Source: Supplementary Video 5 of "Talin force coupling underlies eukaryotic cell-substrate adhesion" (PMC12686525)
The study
The authors compare talin, a protein that links membrane adhesion receptors to actin, from the amoeba Dictyostelium discoideum and from mammals. In one set of experiments they put Dictyostelium talin-A (TalA) and its proposed membrane partner SibA, alone or in combination, into mouse fibroblasts lacking talin-1 and talin-2 (Tln1/2-/-), and film the cells under confinement.

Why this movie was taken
It is the control of that set, Tln1/2-/- fibroblasts without SibA or TalA. These cells cannot activate integrins. They were seeded on pLL-PEG, a non-adhesive coating, and confined to a height of 5 µm with a static micropillar confiner. Single-panel brightfield, no fluorescent marker, 20x objective. The movie opens with a text card. A clock is printed at the top left (apparently h:min:s) and reads 14:30:00 in the last frame; the card says 14 hours, the written legend 12 hours. The frame interval is not stated. Scale bar 50 µm.

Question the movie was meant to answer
How do fibroblasts without talin behave over several hours of confinement, in shape, cell surface and position?

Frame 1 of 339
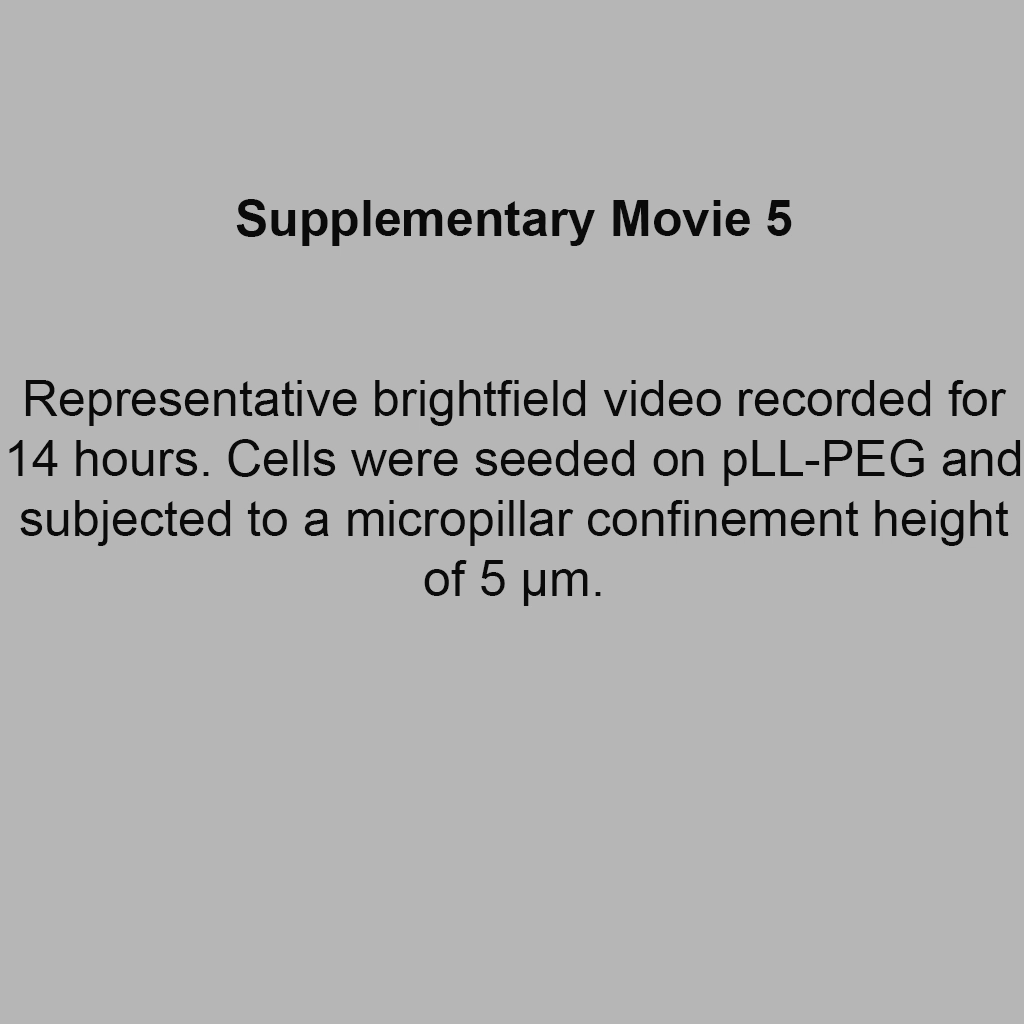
The system is a mouse fibroblast stripped of its main mechanical link to the outside. Normally talin binds the cytoplasmic tails of β-integrins, switches the receptors to their high-affinity state and ties them to actin, so that actin flow and myosin II contraction pull on the substrate and the cell spreads and crawls. Without talin-1 and talin-2, these cells keep their actin cortex, myosin and membrane but cannot activate integrins, and the pLL-PEG coating gives receptors little to hold anyway.

The 5 µm ceiling adds a second challenge. A rounded fibroblast is probably 15 µm or more across, so it must flatten, and its nucleus is likely squeezed too. In other cell types, such confinement raises cortical contractility, provokes blebs, and can drive amoeboid migration in which friction against the two walls replaces specific adhesion. The experiment therefore asks whether a cortex without this clutch can do more than deform its own surface, and sets the baseline against which SibA and TalA are judged.

No cell is visible yet: this frame is only the title card, stating the coating, the confinement height and 14 hours of recording. The cells' starting shape, blebbing and position remain unknown.

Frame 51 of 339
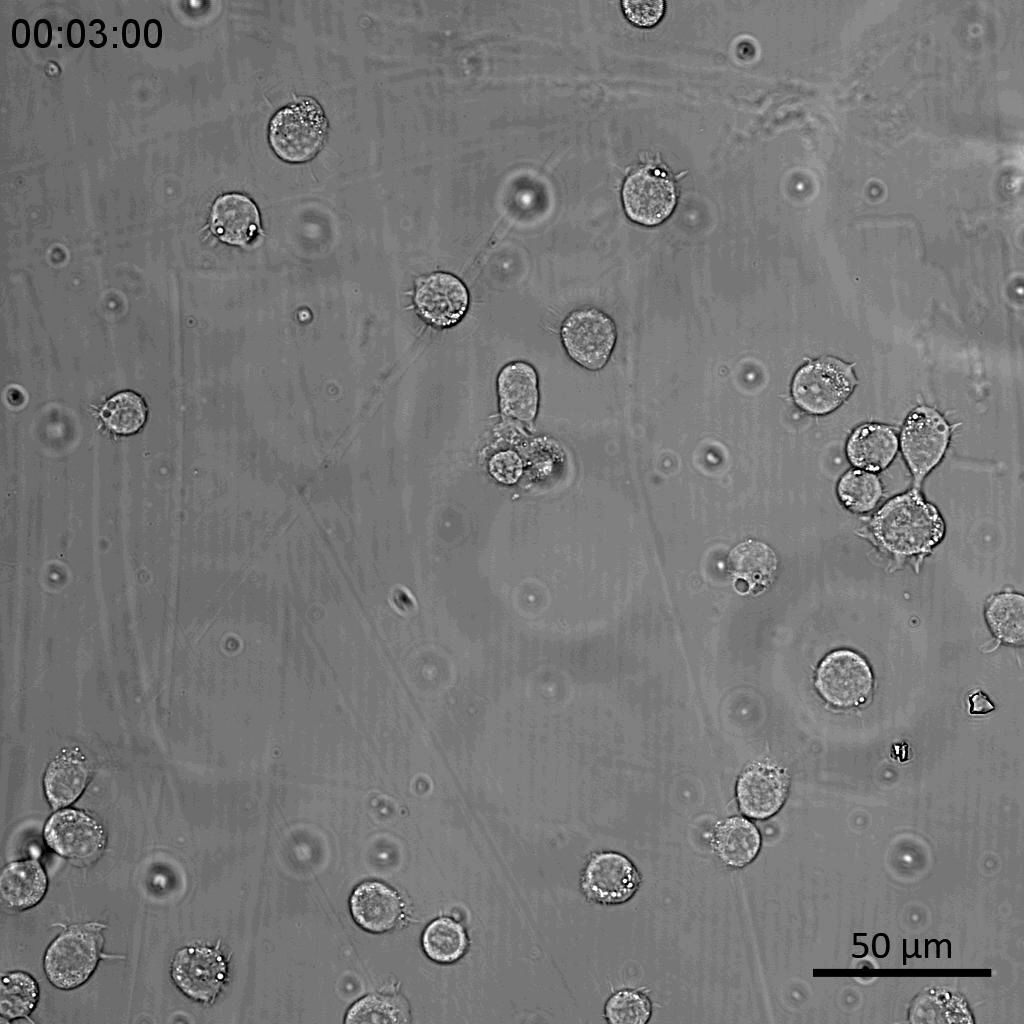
The talin-null fibroblasts start out rounded, with no broad lamellae, as expected when integrins cannot engage a coating that offers little grip. Cortical tension then pulls each cell toward a compact outline, most about 13 to 18 µm across. If they really fill a 5 µm gap, such discs hold the volume of spheres only about 11 to 14 µm wide, so my earlier "15 µm or more" was probably too high.

Their surfaces are not inert. Many cells carry fine spikes, often on one side, probably actin-based filopodia, though some could be retraction fibres; assembling them evidently needs no talin. Large blebs are not widespread, although one cell has clear round vesicles or blebs at its edge. A few cells touch, and one pair is joined by a narrow neck, either late division or cell-cell contact. One elongated cell abuts a ragged, granular cluster, possibly damaged cells.

The clock reads three minutes, so this is a baseline; migration cannot yet be judged.

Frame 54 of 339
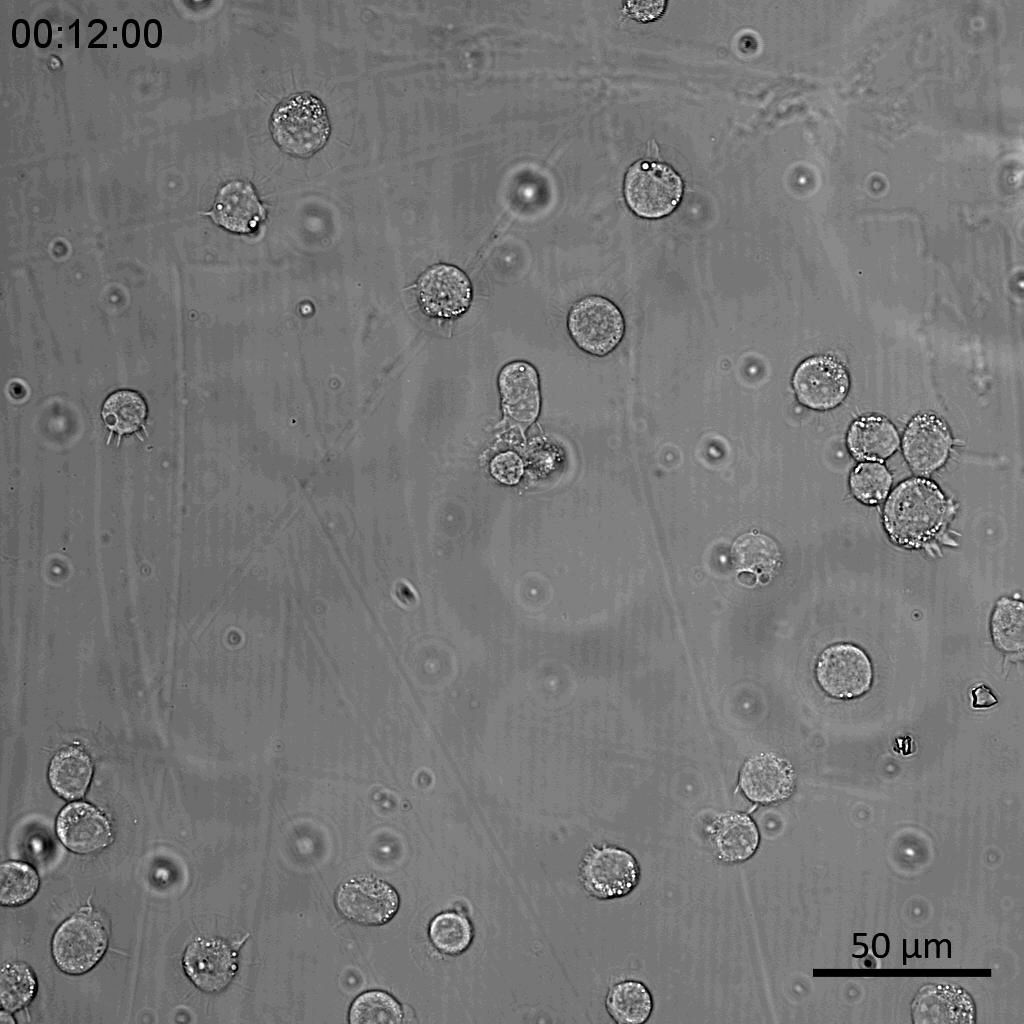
The talin-null cells remodel their cortex and protrusions within minutes but gain little ground. After discounting a shared field drift of about 2 µm, most stay within a few micrometres of their starting positions. Several become rounder, including a tapered cell above the elongated one, as expected if cortical tension meets almost no anchorage.

In the necked pair, the bridge shortens until the two bodies abut, probably by actomyosin contraction or by cell-cell adhesion drawing them together. This weakens my late-division suggestion, though a regressing bridge remains possible. Another touching pair instead moves slightly apart, leaving a thin tether.

Spikes turn over or change sides: the larger cell of the necked pair now carries them on its outer flank, while its isolated neighbour has lost most of them. Cell rotation could contribute. The round structures in the pale cell persist, unlike typical blebs that retract within a minute or two, so vacuoles or stalled blebs are likelier.

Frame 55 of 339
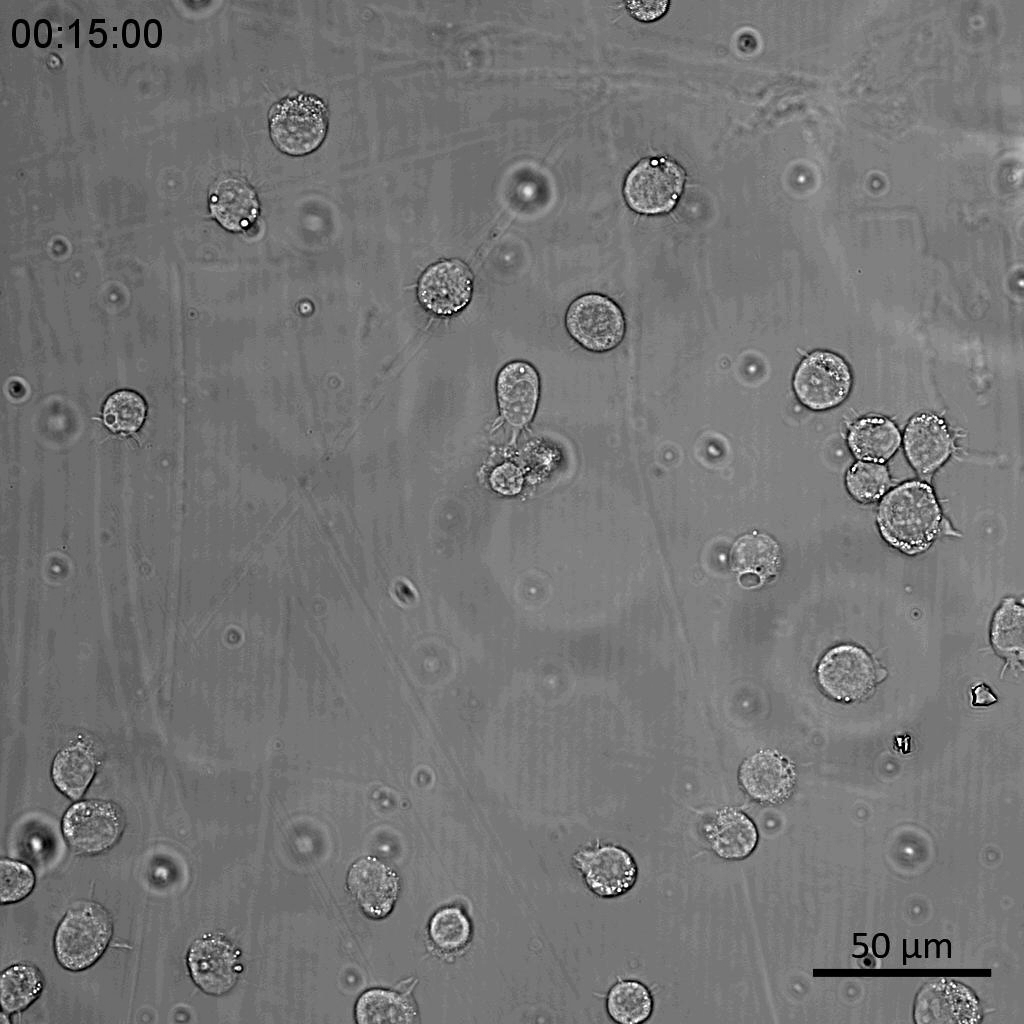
The talin-null cells keep reshaping on a three-minute timescale without turning it into travel. Against nearly stationary debris, most shift only about 1 to 2 µm, and the few that move further mainly change shape: an oval cell near the bottom swings its long axis upright while moving about 4 µm. Without a strong clutch, cortical forces probably deform or turn the body more readily than they propel it.

Cell-cell contacts do bear load. The necked pair separates again, drawing the upper cell into a teardrop, so the earlier shortening was reversible rather than progressive regression. The other tethered pair retains only a faint link.

Spikes disappear from several flanks and return elsewhere. The isolated smooth cell pushes out a small pale bulge, probably a bleb where the membrane has detached from the cortex. In the pale cell, the larger round structure persists and slightly enlarges while its neighbour flattens or disappears; fusion or collapse could explain this.

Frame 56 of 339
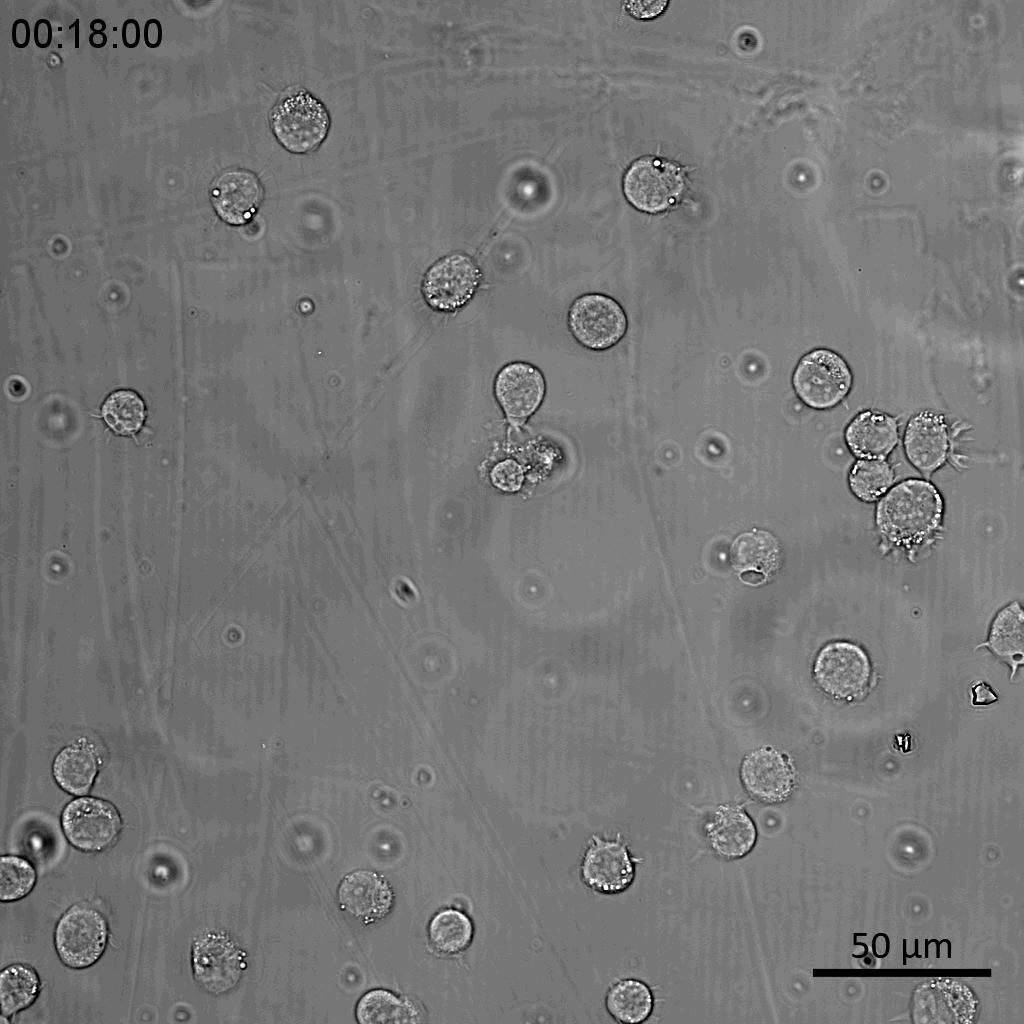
The talin-null cells relocate their surface activity within three minutes while their bodies mostly stay put. In the larger cell of the necked pair, the flank protrusion disappears and a tuft of spikes forms at the opposite end from the neck. Its bright granules do not shift with the spikes, so local actin disassembly and reassembly explains this better than whole-cell rotation. In the spiky cell near the bottom, rotation remains possible.

Cortical tension keeps rounding the bodies. The elongated cell shortens and swells toward a sphere while a stalk still holds it to the granular cluster, so that attachment resists retraction. The oval cell that had swung upright is now round and displaced about 3 µm, making its earlier reorientation transient.

The smooth cell's bulge has largely gone, leaving a faint fringe, which supports a bleb recovered by cortex reassembly. The pale cell's round structure persists, more like a vacuole or stalled bleb.

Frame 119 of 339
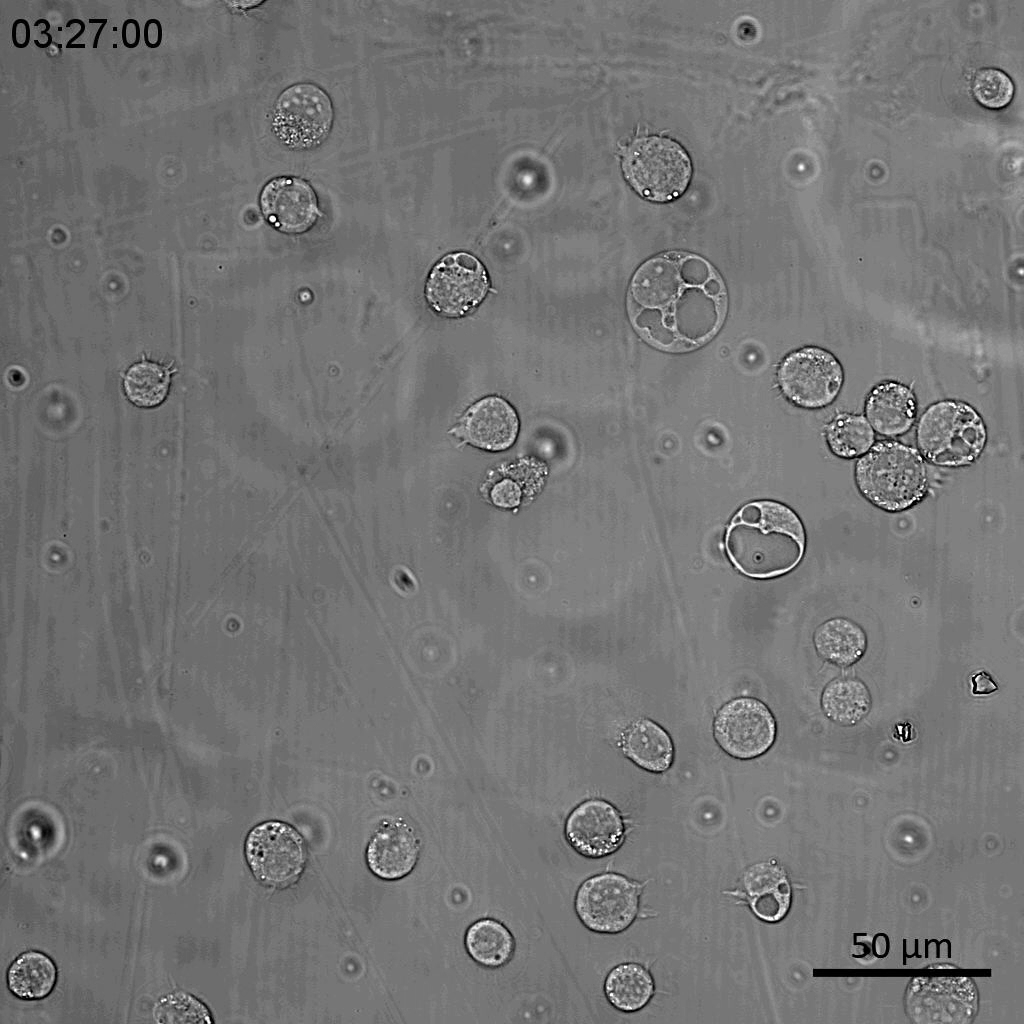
Over three hours, several talin-null cells accumulate fluid in large vacuoles, and a few crawl. The pale cell's persistent round structure was a vacuole rather than a stalled bleb: it enlarges within the first hour and now fills most of the cell, which widens from about 14 to 22 µm. The once tapered cell swells to about 29 µm, with several vacuoles around what is probably its nucleus. Fluid uptake, perhaps by macropinocytosis, or endolysosomal swelling fits best. It is reversible: the upper cell of the tethered pair fills with vacuoles after about an hour and has lost the large ones by now.

One rounded cell divides at about 1:36–1:51, and its two 14 µm daughters stay joined by fine strands.

Most cells stay within roughly 15 µm of their sites, but some travel. One leaves the lower-left touching pair and covers about 64 µm in two hours, near 0.5 µm/min; another covers about 54 µm with a pale, flattened, spiked front and a smooth rear. Their paths diverge while debris stays still, so friction-driven crawling is likelier than flow.

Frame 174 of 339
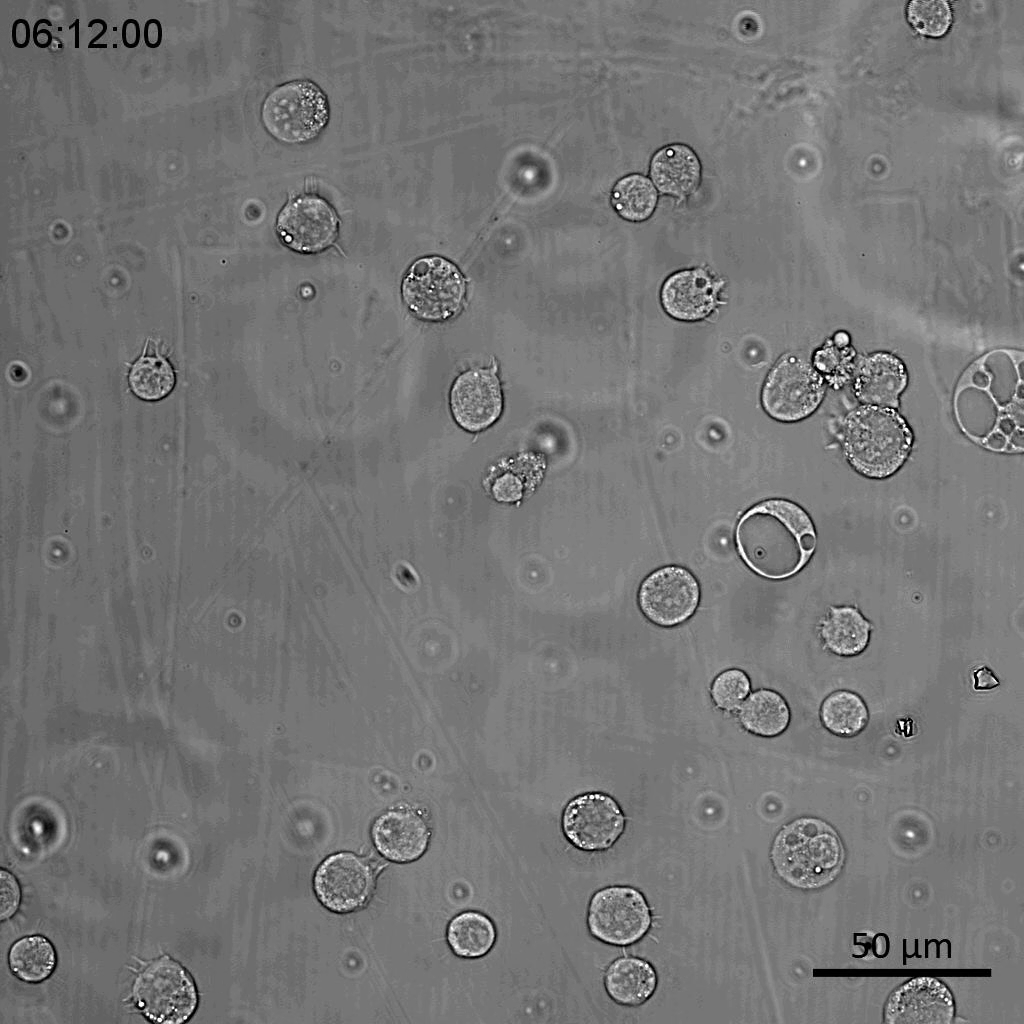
The talin-null cells now take up and expel fluid on a scale of hours, and survive it. The largest vacuolated cell throws out broad pale blebs and empties between about 4:12 and 5:15, shrinking from 29 to about 16 µm where it sits, and becomes a small spiky cell. A spiked, vacuolated cell near the bottom swells to about 29 µm, then falls to about 20 µm. A vacuolated member of the cluster detaches and swells to about 29 µm at the field edge, while the pale cell holds at 22–23 µm, an apparent plateau.

Two cells divide: a spiky 20 µm cell at about 5:10, sharing its bright granules, and at about 5:50 the cell that had earlier lost its vacuoles, giving unequal daughters of about 11 and 14 µm. An earlier daughter blebs all over, then recovers within minutes. In the cluster, one small cell shrivels into tight blebs at about 5:10 and stays so, suggesting death.

One former partner in the tethered pair crawls about 42 µm, with a thin granular front and a tapering rear; a lower-left cell moves 20 µm to meet its neighbour.

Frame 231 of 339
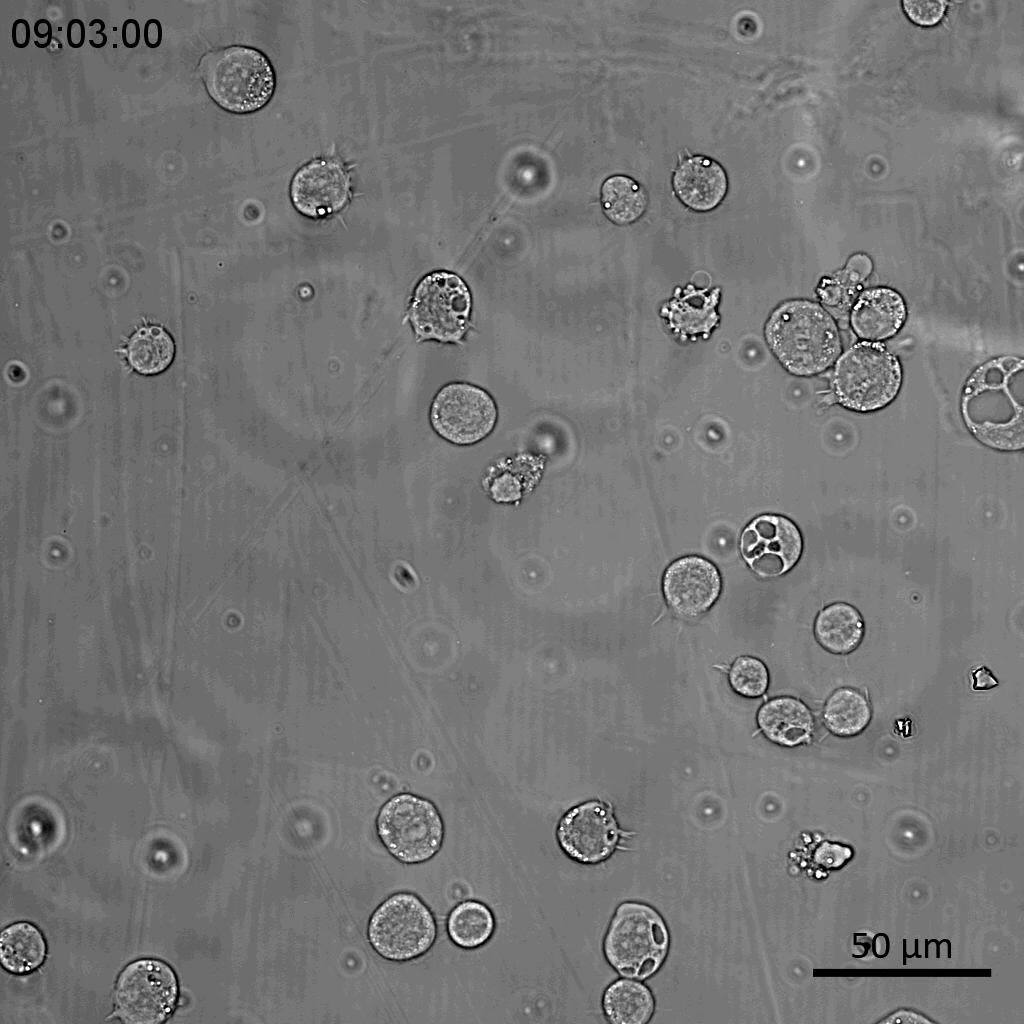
The talin-null cells now handle their fluid load in different ways, and more of them die. The pale cell shrinks from about 22 to 17 µm, its giant vacuole replaced by several smaller ones. It has therefore shed fluid, probably by exocytosis, so my "plateau" was only temporary.

The vacuolated cell near the bottom shrinks further, then collapses into a blebbed remnant at about 7:30. The spiky cell left of the cluster, the same one that emptied its vacuoles hours before, was smooth only nine minutes ago, then blebbed all over within three minutes and has stayed so. This suggests apoptotic contraction, though survivable hypercontractility is possible. The cluster's shrivelled cell balloons pale membrane, supporting its death.

Other cells enter mitosis: the cluster's left cell has swollen and shows a central band, probably its chromosomes at metaphase.

The cluster shifts about 18 µm and carries its dead cell along. The uppermost left cell moves about 18 µm alone, a broad clear bulge leading and granules behind, so bleb-driven crawling is possible. One lower-left cell moves another 20 µm, leaving the neighbour it had met.

